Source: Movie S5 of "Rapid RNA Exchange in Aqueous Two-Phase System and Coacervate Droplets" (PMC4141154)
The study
The authors ask how well membrane-free droplets (aqueous two-phase systems and coacervates) and fatty acid vesicles keep hold of short RNA. They use fluorescence recovery after photobleaching (FRAP): fluorescent RNA is bleached with a laser and the same place is then imaged over time. There are no living cells in the sample.

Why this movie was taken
It is the vesicle sample, for comparison with the droplets. Oleic acid vesicles were made in bicine-NaOH buffer, pH 8.5, with a 15-nucleotide RNA carrying 6-FAM (green; brightness reports unbleached labelled RNA). The sample was not gel filtered, so labelled RNA was present outside the vesicles as well as inside. The entire window was photobleached, not just one vesicle. Single-panel confocal view at room temperature. A text card reads "Pre-bleach"; a clock in seconds is printed at top left and reads 590 sec in the last frame. The frame interval is not stated. Scale bar 10 µm.

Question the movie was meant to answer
After bleaching, does green fluorescence change inside the vesicles and in the surrounding solution, and over what time?

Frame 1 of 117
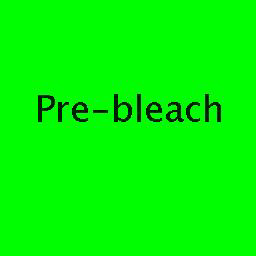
The system is a protocell model: oleic acid vesicles suspended in bicine buffer with a 15-nucleotide RNA tagged with 6-FAM. At pH 8.5, near the apparent pKa of oleic acid in bilayers, part of the oleic acid is deprotonated, and hydrogen bonding between the acid and its soap lets these single-chain lipids assemble into bilayers. In other work, such membranes are dynamic, exchanging lipid monomers and passing small solutes, yet a charged oligonucleotide crosses them very slowly. Because the sample was not gel filtered, RNA lies on both sides of the membrane, so the bilayer should separate two pools of the same molecule.

Bleaching the whole window destroys the fluorophore without removing the RNA, so any later brightening must come from intact labelled RNA arriving from outside the bleached region. RNA in the surrounding solution can diffuse in freely, whereas RNA refilling a vesicle must also cross its membrane. Comparing the two over about ten minutes therefore tests how well the bilayer holds its RNA.

The vesicles are not visible yet: this frame is only the "Pre-bleach" card, and its uniform fill is not 6-FAM signal. It announces the unbleached state but gives no evidence about RNA distribution.

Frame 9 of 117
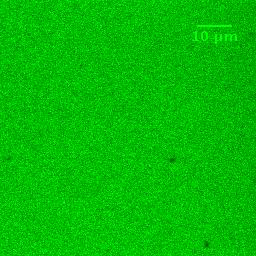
The labelled RNA is now visible, and it fills the sample almost evenly. This is probably the unbleached state, since the frame follows the "Pre-bleach" card and shows no clock yet. The vesicles barely stand out: one body about 7 µm across is only some 4-5% brighter than the solution, close to the noise by eye. Its membrane therefore already encloses labelled RNA at nearly the outside concentration, as expected if it trapped RNA solution while closing; the small excess may mean slight dilution outside, but that is a guess. The excess is spread across the whole body and not gathered in a rim, so there is no sign that RNA collects on the membrane, as expected if the anionic oleate surface repels its phosphates. In coacervates, by contrast, RNA is typically concentrated by binding.

A few spots, about 1–2 µm across, hold less labelled RNA; they may be oil droplets or tightly layered lipid with little water inside. Near-equal brightness cannot show whether RNA crosses the membrane; the bleach must first make the two pools distinguishable.

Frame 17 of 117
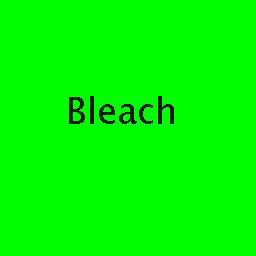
The labelled RNA is about to be split into two distinguishable pools, but this frame shows only the "Bleach" card, so neither loss of 6-FAM signal nor any vesicle response can be read from it. The card does support the earlier reading that the evenly filled sample was the unbleached state.

Fluorescein typically bleaches when excited dye reacts irreversibly, often with oxygen. Light passes through the bilayer, so RNA inside and outside the vesicles in the window is exposed alike. The difference should come from mobility: a free 15-mer probably diffuses at around 100 µm²/s, fast enough to cross tens of micrometres in seconds. Outside RNA may therefore be partly replaced even during the bleach, whereas RNA held by a membrane would stay in the beam. If the bilayer holds its RNA, vesicles should emerge as dim bodies in brighter solution; if it leaks quickly, they should stay hidden.

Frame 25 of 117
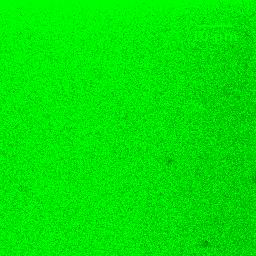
The labelled RNA is probably being bleached now, and no vesicle has yet turned darker than the solution. Although this frame follows the "Bleach" card, 6-FAM signal remains strong throughout and no recovery clock is visible, so it is more likely a scan during the bleach than a point in the recovery. A strong laser drives each remaining dye to emit more, so bright signal here does not mean that the RNA escaped damage, and near-saturated signal would hide partial loss. The large vesicle still keeps its faint excess of signal, so the RNA inside it has not yet visibly lost more dye than the RNA outside.

The signal is strongest along one edge and fades across the field. The same field was nearly even before the bleach, so dye may already be running down unevenly as the beam sweeps; uneven bleaching light could do the same, and I would not yet read it as RNA flowing in.

The absence of dim vesicles is not evidence of leakage. Inside and outside RNA are being exposed together, and contrast should appear only once fresh RNA replaces the bleached outside pool. A few small RNA-poor spots remain, as expected for lipid-rich bodies.

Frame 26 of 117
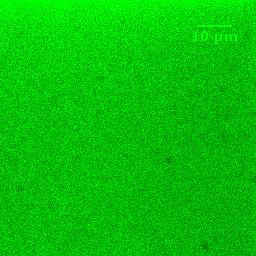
The labelled RNA is losing its fluorescence across the whole window, inside and outside the vesicles alike, which supports the reading that these scans belong to the bleach. In one frame the 6-FAM signal falls by roughly a fifth. Part of the real loss may have been hidden by near saturation, and a change in laser power could also contribute, so the drop does not measure the bleached fraction.

The large vesicle now matches the solution: its faint excess has gone, so the RNA inside it has lost slightly more signal than the RNA outside. That is the direction expected if only the outside pool is resupplied, though saturation in the previous scan makes this first step hard to trust. One edge of the field loses much less than the rest. That edge was no brighter before the bleach, so ordinary uneven illumination does not explain it; weaker bleaching light there, intact RNA diffusing in from beyond the window, or both could.

The small RNA-poor bodies remain in nearly the same places, so they are probably lipid-rich particles that were there before the bleach, rather than vesicles newly revealed by it.

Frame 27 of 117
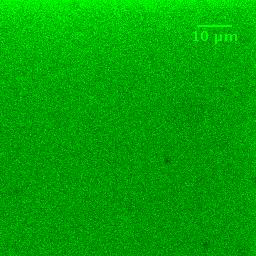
The labelled RNA keeps losing fluorescence throughout the window. 6-FAM signal drops again by a smaller step than in the previous interval, though the earlier saturation makes the two hard to compare. Shrinking steps would be expected if each scan destroys a fraction of the remaining intact dye while unbleached RNA diffuses in, including from above and below the focal plane. Two steps cannot separate these effects.

The first sign that a membrane holds its RNA appears here: the place where the large vesicle matched the solution is now about 5% dimmer than its surroundings. The difference is too small to give an outline by eye, but it has the right place and size, and it is what resupply of the solution alone would produce. The bright edge of the field loses much less than the centre, so its lead is growing, as inflow of intact RNA or weaker bleaching at that edge would predict.

Two RNA-poor bodies stay nearly in place, while another has almost faded, probably by drifting out of focus. These bodies therefore seem free to move, unlike firmly attached particles.

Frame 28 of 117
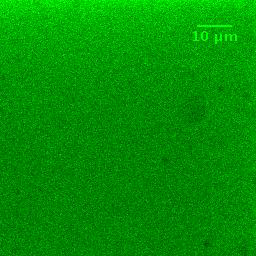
One vesicle is now separating visibly from the solution. As the 6-FAM signal falls further overall, a dim, roughly round patch about 7 µm across appears, some 11% darker than the solution around it, twice the difference of the previous frame. This is the contrast expected if a membrane keeps bleached RNA in the beam while unbleached RNA diffuses into the surrounding solution. Because the free RNA can be resupplied from above and below the focal plane as well as from the borders, contrast can arise even in the middle of the window.

The outline is still incomplete to the eye, but the patch lies exactly where a body of the same size was slightly brighter than the solution before bleaching. A lipid-rich body drifting into focus would not have been bright there first, so a vesicle that has lost its enclosed signal is the better reading. It should stay and sharpen as bleaching continues.

Among the small RNA-poor bodies, one fades while another becomes clearer, consistent with drift through the focal plane.

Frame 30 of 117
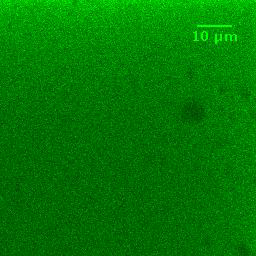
The vesicle is separating from the solution because it keeps its bleached RNA. The dim patch stays in place, about 7 µm across, and darkens in each successive frame, from about 11% to 22% below the solution, which also keeps losing 6-FAM signal. Light destroys dye on both sides of the membrane, but only the outside pool is replenished by intact RNA. Without a barrier, a free 15-mer would even out a difference this small in well under a second, so a contrast that lasts and grows suggests that the bilayer slows exchange.

A lipid-rich body moving slowly into focus could also darken in place, but it would not explain why the same spot carried slightly more RNA signal than the solution at the start. The blurred margin fits a sphere cut away from its midplane or slightly out of focus, or simply low contrast, so it says little about the membrane itself.

Several small RNA-poor bodies fade while others emerge near the vesicle; they may be drifting through focus, though new ones could also be small vesicles losing signal.

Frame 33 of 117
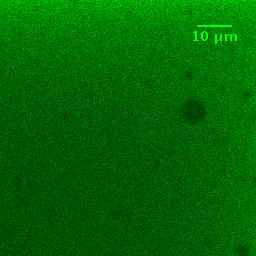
The vesicle now stands out as a closed compartment, most simply because its membrane holds bleached RNA inside while intact RNA keeps resupplying the solution. Over these frames it stays in place at about 7 µm across while its interior darkens and its outline becomes complete; the solution loses 6-FAM signal more slowly. A lipid body rising into focus would usually widen as it darkened, so the nearly constant width favours a vesicle. The interior looks evenly dim, as expected if RNA mixes freely inside and the barrier lies at its boundary.

Several smaller bodies nearby also hold their positions and darken together. A larger one near a corner, about 3 µm across, does the same; it too was not dark before the bleach, so it behaves as a second vesicle. I earlier favoured drift through focus for the small bodies, but many are more likely smaller vesicles being bleached. The solution stays brighter along two adjoining borders, as inflow of intact RNA or weaker bleaching there would produce.

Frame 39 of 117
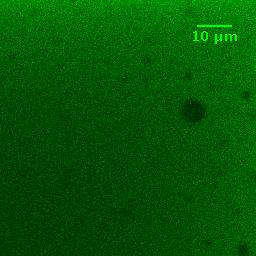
The vesicle is still losing its enclosed 6-FAM signal with no visible resupply, so its membrane continues to act as a barrier under bleaching. Its interior darkens by about a quarter over these frames and its edge becomes clearer, while its width and position barely change. The solution beside it dims by only about 15%, as expected if intact RNA diffusing in partly offsets dye destruction there. A pre-existing RNA-free lipid droplet is harder to reconcile with this gradual darkening at constant size.

The solution dims more away from the two bright borders than beside them, so the gradient across the field is still deepening. A fixed illumination pattern should not do this; inflow of intact RNA should. The opposite borders stay dim, however, so uneven bleaching probably contributes.

Two small bodies near the vesicle persist, probably as smaller vesicles, while fainter ones come and go, perhaps by Brownian motion through focus. With no recovery clock yet, this still looks like bleaching.

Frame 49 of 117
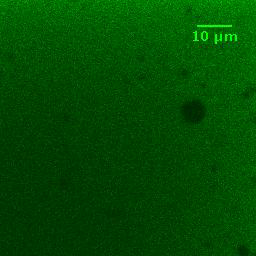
The vesicle has probably lost most of the 6-FAM signal it can lose, while the solution is still slowly running down. Its interior stays evenly dark with little further change, and the solution dims slightly, most clearly away from the two bright borders. Dye loss outside therefore still slightly exceeds the supply of intact RNA, though the slow pace suggests that the two are nearing balance.

The vesicle's flat, low signal does not by itself prove a tight membrane. It could be detector background plus light from solution above and below, or slow RNA entry matched by bleaching. Only recovery after the bleach can separate these.

The vesicle keeps its size and place, so it is probably resting on or attached to a surface. The small body beside it shifts by about 1 µm, and another near the border gains a close neighbour, as Brownian motion would allow; nothing shows that they fuse. No recovery clock has appeared, so bleaching probably continues.

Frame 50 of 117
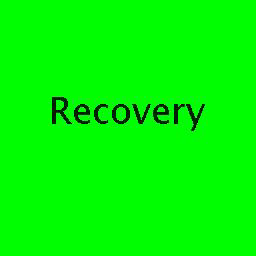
The bleach is now ending, so the RNA pools can show how fast they exchange without strong light destroying dye. This frame is only the "Recovery" card and shows no change in 6-FAM signal, but it supports reading the preceding scans as the bleach.

In the solution, intact RNA should now diffuse in unopposed, and with free diffusion the signal should rise within seconds to tens of seconds. The vesicle can brighten only if intact RNA enters across the bilayer, trading places with bleached RNA at roughly equal total concentration. For a radius near 3 µm, a permeability of about 10⁻⁷ cm/s would refill much of it in around ten minutes; staying dark that long would imply a tighter membrane. An RNA-free lipid droplet would also stay dark, but this body was slightly brighter than the solution before bleaching, which shows that it contained labelled RNA that is now bleached.

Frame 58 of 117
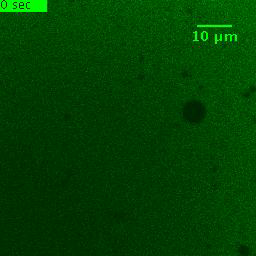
The recovery clock now reads 0 sec, and the system starts with two distinct RNA pools: an evenly dark vesicle, still 6-7 µm across, in a dim but clearly brighter solution. The vesicle's contrast has outlasted the break marked by the card, which fits bleached RNA held behind the membrane, but a single starting frame cannot show whether RNA enters slowly. Its remaining faint signal may be background or light from solution above and below.

The solution is brightest toward the same two adjoining borders and dimmest at the opposite corner. This gives a test of the earlier uncertainty: if bleaching and inflow made the gradient, free RNA should largely level it within about a minute, whereas uneven illumination would leave it in place. Absolute 6-FAM brightness may not be comparable with the bleach scans, since laser power was probably lowered.

Several smaller dark bodies also remain, some probably vesicles, and they should be followed alongside the large one.

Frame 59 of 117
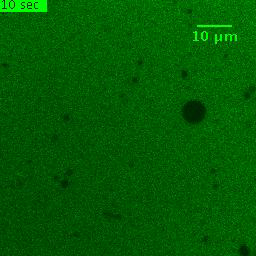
Within 10 seconds of the bleach, intact RNA has refilled much of the solution but not the vesicle. 6-FAM signal in the surroundings more than doubles, with the largest proportional rise in the areas that were dimmest, as free diffusion of a 15-mer over tens of micrometres predicts. The vesicle stays evenly dark at the same size and place. Reversible dye recovery or higher laser power should also have brightened any emitting RNA inside, so fresh RNA arriving outside is the better explanation. If less than a tenth of the interior has exchanged, permeability is below roughly 10⁻⁶ cm/s; only longer times can tighten that limit.

The gradient has already shrunk a good deal, although the dimmest corner is still about a third below the brighter side, so most of it came from bleaching and inflow and not from fixed illumination. Because the interior did not brighten with the solution, its faint signal is probably mostly background, not light from above and below. Smaller dark bodies, including a cluster far from the vesicle, now stand out, probably because the solution around them brightened, though some may have drifted into focus.

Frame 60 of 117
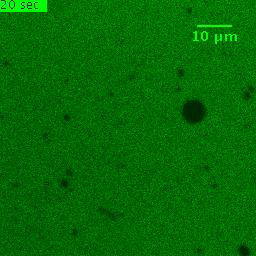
Intact RNA is still replacing bleached RNA in the solution at 20 seconds, but more slowly, while the vesicle interior stays dark. 6-FAM signal outside rises by a smaller step than in the first 10 seconds, and the dim corner nearly matches the rest. That the rise continues suggests the long bleach also depleted RNA beyond the window, so the last supply must diffuse from farther away. The vesicle keeps its size and shows no brightening inward from its edge; if less than a tenth of its RNA has exchanged, permeability is below about 5 × 10⁻⁷ cm/s.

Several small bodies shift by about 1 µm, but the vesicle does not measurably move. Free Brownian motion should carry a sphere this size more than 1 µm in 10 seconds, so it is probably held at a surface. A thin, bent body several micrometres long looks longer than before; it may be a flexible threadlike vesicle, a form known for oleate, or a chain of small ones.

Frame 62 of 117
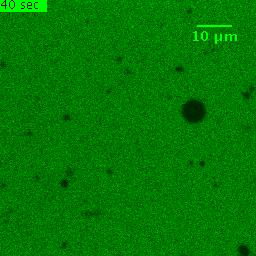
Intact RNA is still topping up the solution at 40 seconds, while the vesicle gains no visible signal. The surrounding 6-FAM signal rises again and the formerly dim corner now nearly matches the rest, so most of that gradient came from bleaching and inflow, not fixed illumination. If less than a tenth of the vesicle's RNA has exchanged, permeability is below about 3 × 10⁻⁷ cm/s. A smaller vesicle should refill sooner, having more membrane per volume; the roughly half-sized body at the corner also stays dark, which fits a tight membrane if it is a vesicle.

The small bodies separate into held ones, such as a close pair that barely moves, and others that wander or pass through focus, as Brownian motion predicts. The thin body moves about 5 µm and straightens while staying together, which favours a flexible threadlike vesicle or a linked chain over chance alignment.

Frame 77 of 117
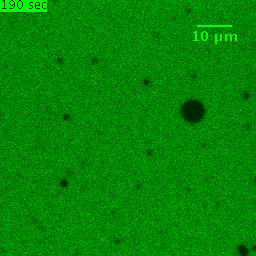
By 190 seconds the vesicle still shows no refilling, while the solution has stopped recovering. The surrounding 6-FAM signal rises until about 70-90 seconds and then holds an even plateau, so intact RNA has been waiting outside the membrane for nearly two minutes. The plateau is only about two thirds of the pre-bleach level. Bleached RNA still mixed into the solution could explain that, but so could different imaging settings, so I cannot say that exchange with the wider sample is complete. The interior stays uniformly dark at constant size and has gained less than about 2% of the outside signal, which puts permeability below about 10⁻⁸ cm/s. The held corner body also stays dark.

Several small bodies and the thin one shift about 7-17 µm in the same direction, while the vesicle and a few others stay put. I earlier credited this wandering to Brownian motion alone, but a shared direction points to slow flow as well, with the stationary bodies probably attached. At roughly 0.1 µm/s, this flow is too slow to rival RNA diffusion. A vesicle carried in from well beyond the bleached region should hold intact RNA and go unseen, so dark newcomers are either lipid-rich bodies or vesicles bleached just outside the window or focal plane. Only a couple of bodies were dark before the bleach, which favours bleached vesicles.

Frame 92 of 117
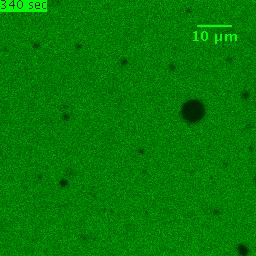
The vesicle still shows no entry of intact RNA at 340 seconds, so its membrane separates the same two pools even though the outside supply recovered long ago. Its interior stays evenly dark at constant size, as does the corner body. If less than about 2% of its RNA has exchanged, permeability is below about 7 × 10⁻⁹ cm/s. The solution's 6-FAM signal has now fallen by about a tenth from its plateau. If imaging scans are slowly bleaching dye, they could also hide a little RNA entering the vesicle, so that limit is approximate.

Several small bodies drift another 6-9 µm in a shared direction, but they stall or briefly reverse midway, so the flow is slower and less steady than I suggested. One body moves about 2 µm by 210 seconds and then stays fixed, probably because it adheres to the surface. This supports attachment as the reason the vesicle stays put.

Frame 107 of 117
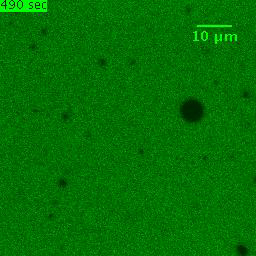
The vesicle still shows no entry of intact RNA at 490 seconds: its interior stays evenly dark, its size is unchanged, and the corner body also stays dark. If less than about 2% of its RNA has exchanged, permeability is below about 5 × 10⁻⁹ cm/s.

The solution keeps losing 6-FAM signal, another eighth or so over this interval. The decline is gradual and even across the field, so probable causes are dye loss from repeated scanning or slow focus or laser drift. A slow, steady fall fits bleaching of this window alone less well, because RNA crosses the window within tens of seconds and should have settled to a balance early. RNA entering vesicles is unlikely, since their small volume could hardly deplete the solution. The contrast shrinks only because the outside dims.

Small free bodies travel about 1-11 µm in roughly the same direction, while the attached ones stay put. Such unequal speeds would fit slow flow that weakens near a surface, with Brownian motion added. Two bodies come within about 4-5 µm of each other but remain separate.

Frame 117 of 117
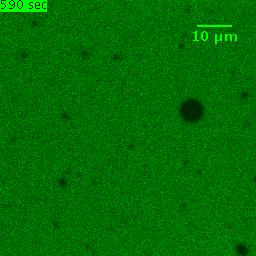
The vesicle still holds its bleached RNA apart from the intact RNA outside at 590 seconds. Its interior stays evenly dark at constant size, and the corner body stays dark, while the solution's 6-FAM signal is about 5% lower. If less than about 2% of the vesicle's RNA has exchanged, its permeability is below about 4 × 10⁻⁹ cm/s and its exchange half-time exceeds about five hours, though bleaching by the repeated scans could hide a little entry. The limit describes the whole boundary, which may contain several bilayers.

Free small bodies drift another 3–5 µm in roughly the same direction. Most attached ones stay put, but the small body that had stuck at about 210 seconds comes loose near 560 seconds and moves about 3 µm with the drift, so its hold on the surface was weak and reversible.

Overall, the solution reached its plateau within about 90 seconds while the vesicle did not recover in ten minutes. The outside RNA was therefore mobile, so the membrane most simply explains the block. Membrane-free droplets lack this barrier: a bleached ATP/polylysine droplet of the same study regains most of its lost signal within about a minute, and in other coacervates RNA exchanges over about 1-5 minutes (PMC11338219).

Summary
In this protocell model, oleic acid bilayers separate enclosed 15-mer RNA from the same RNA outside. Before bleaching the two pools are nearly equal: one vesicle about 7 µm across is only some 4-5% brighter than the solution, so it already holds labelled RNA. Strong light then destroys 6-FAM on both sides, but intact RNA diffuses in to replenish only the solution. The vesicle loses its excess by frame 26, is measurably dimmer by frame 27, and emerges as a dark body (visible in frame 28, clear by frame 33) without changing size. A 3 µm body near a corner follows the same course. An RNA-free droplet that was always there would not do this.

Once recovery begins (0 sec), the solution makes about 40% of its rise in 10 seconds and 60% in 20 seconds, and levels off by about 70-90 seconds at roughly two thirds of the pre-bleach level. From about 190 seconds it falls by a quarter, evenly across the field, probably from repeated scanning or from focus or laser drift. The vesicle interior stays evenly dark through 590 seconds. The membrane most simply explains this block: the RNA outside is clearly mobile, yet the charged RNA does not cross detectably. If less than about 2% exchanged, permeability is below about 4 × 10⁻⁹ cm/s. This fits the view that only nucleotides and very short oligomers pass such bilayers (PMC11338219).

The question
Fluorescence returns in the surrounding solution, mostly within 20-40 seconds and to a plateau by about 90 seconds (frames 58-67), but not inside the vesicle over 590 seconds (frames 58-117). The smaller corner vesicle also stays dark.

The movie answers clearly for the solution and this vesicle, and only partly for oleate vesicles in general. It offers one large vesicle, without a lipid marker or a count of bilayers. Its slight excess before the bleach (frames 9 and 25) and its darkening during it (frames 26-49) are the main evidence that it contained labelled RNA. The incomplete plateau could mean that bleached RNA remained in the solution, or that imaging settings differed. Slow entry over hours, or a little entry hidden by imaging bleaching, remains possible.

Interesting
1. The vesicle is slightly brighter than the solution before bleaching, across its whole width and with no rim. It probably trapped RNA passively, without adsorbing it; slight later dilution outside could explain the excess, but that is a guess. I am fairly sure of the excess, less of its cause. Calibrated, unsaturated imaging of many unbleached vesicles with a lipid dye would test this.

2. The vesicle, corner body and some small bodies shift together by about 0.4-0.6 µm during recovery, nearly keeping their spacing, while other bodies travel up to about 30 µm in a shared direction. The first group probably shares an attachment to the glass and moved with stage drift; the others ride a slow flow. One small body sticks at about 210 seconds and comes loose near 560 seconds, so attachment can be weak. Z-stacks and passivated glass could test attachment and whether it alters permeability.

3. Only about two bodies are dark before the bleach, but some 14-20 are dark during recovery. Most are therefore probably small vesicles holding bleached RNA, and not lipid-rich particles. Dark bodies still arrive late, and some may have been bleached just outside the window or focal plane. I am moderately sure. Lipid dye plus an unbleached control window would test this, and would show whether the bent, thin body is a threadlike vesicle.

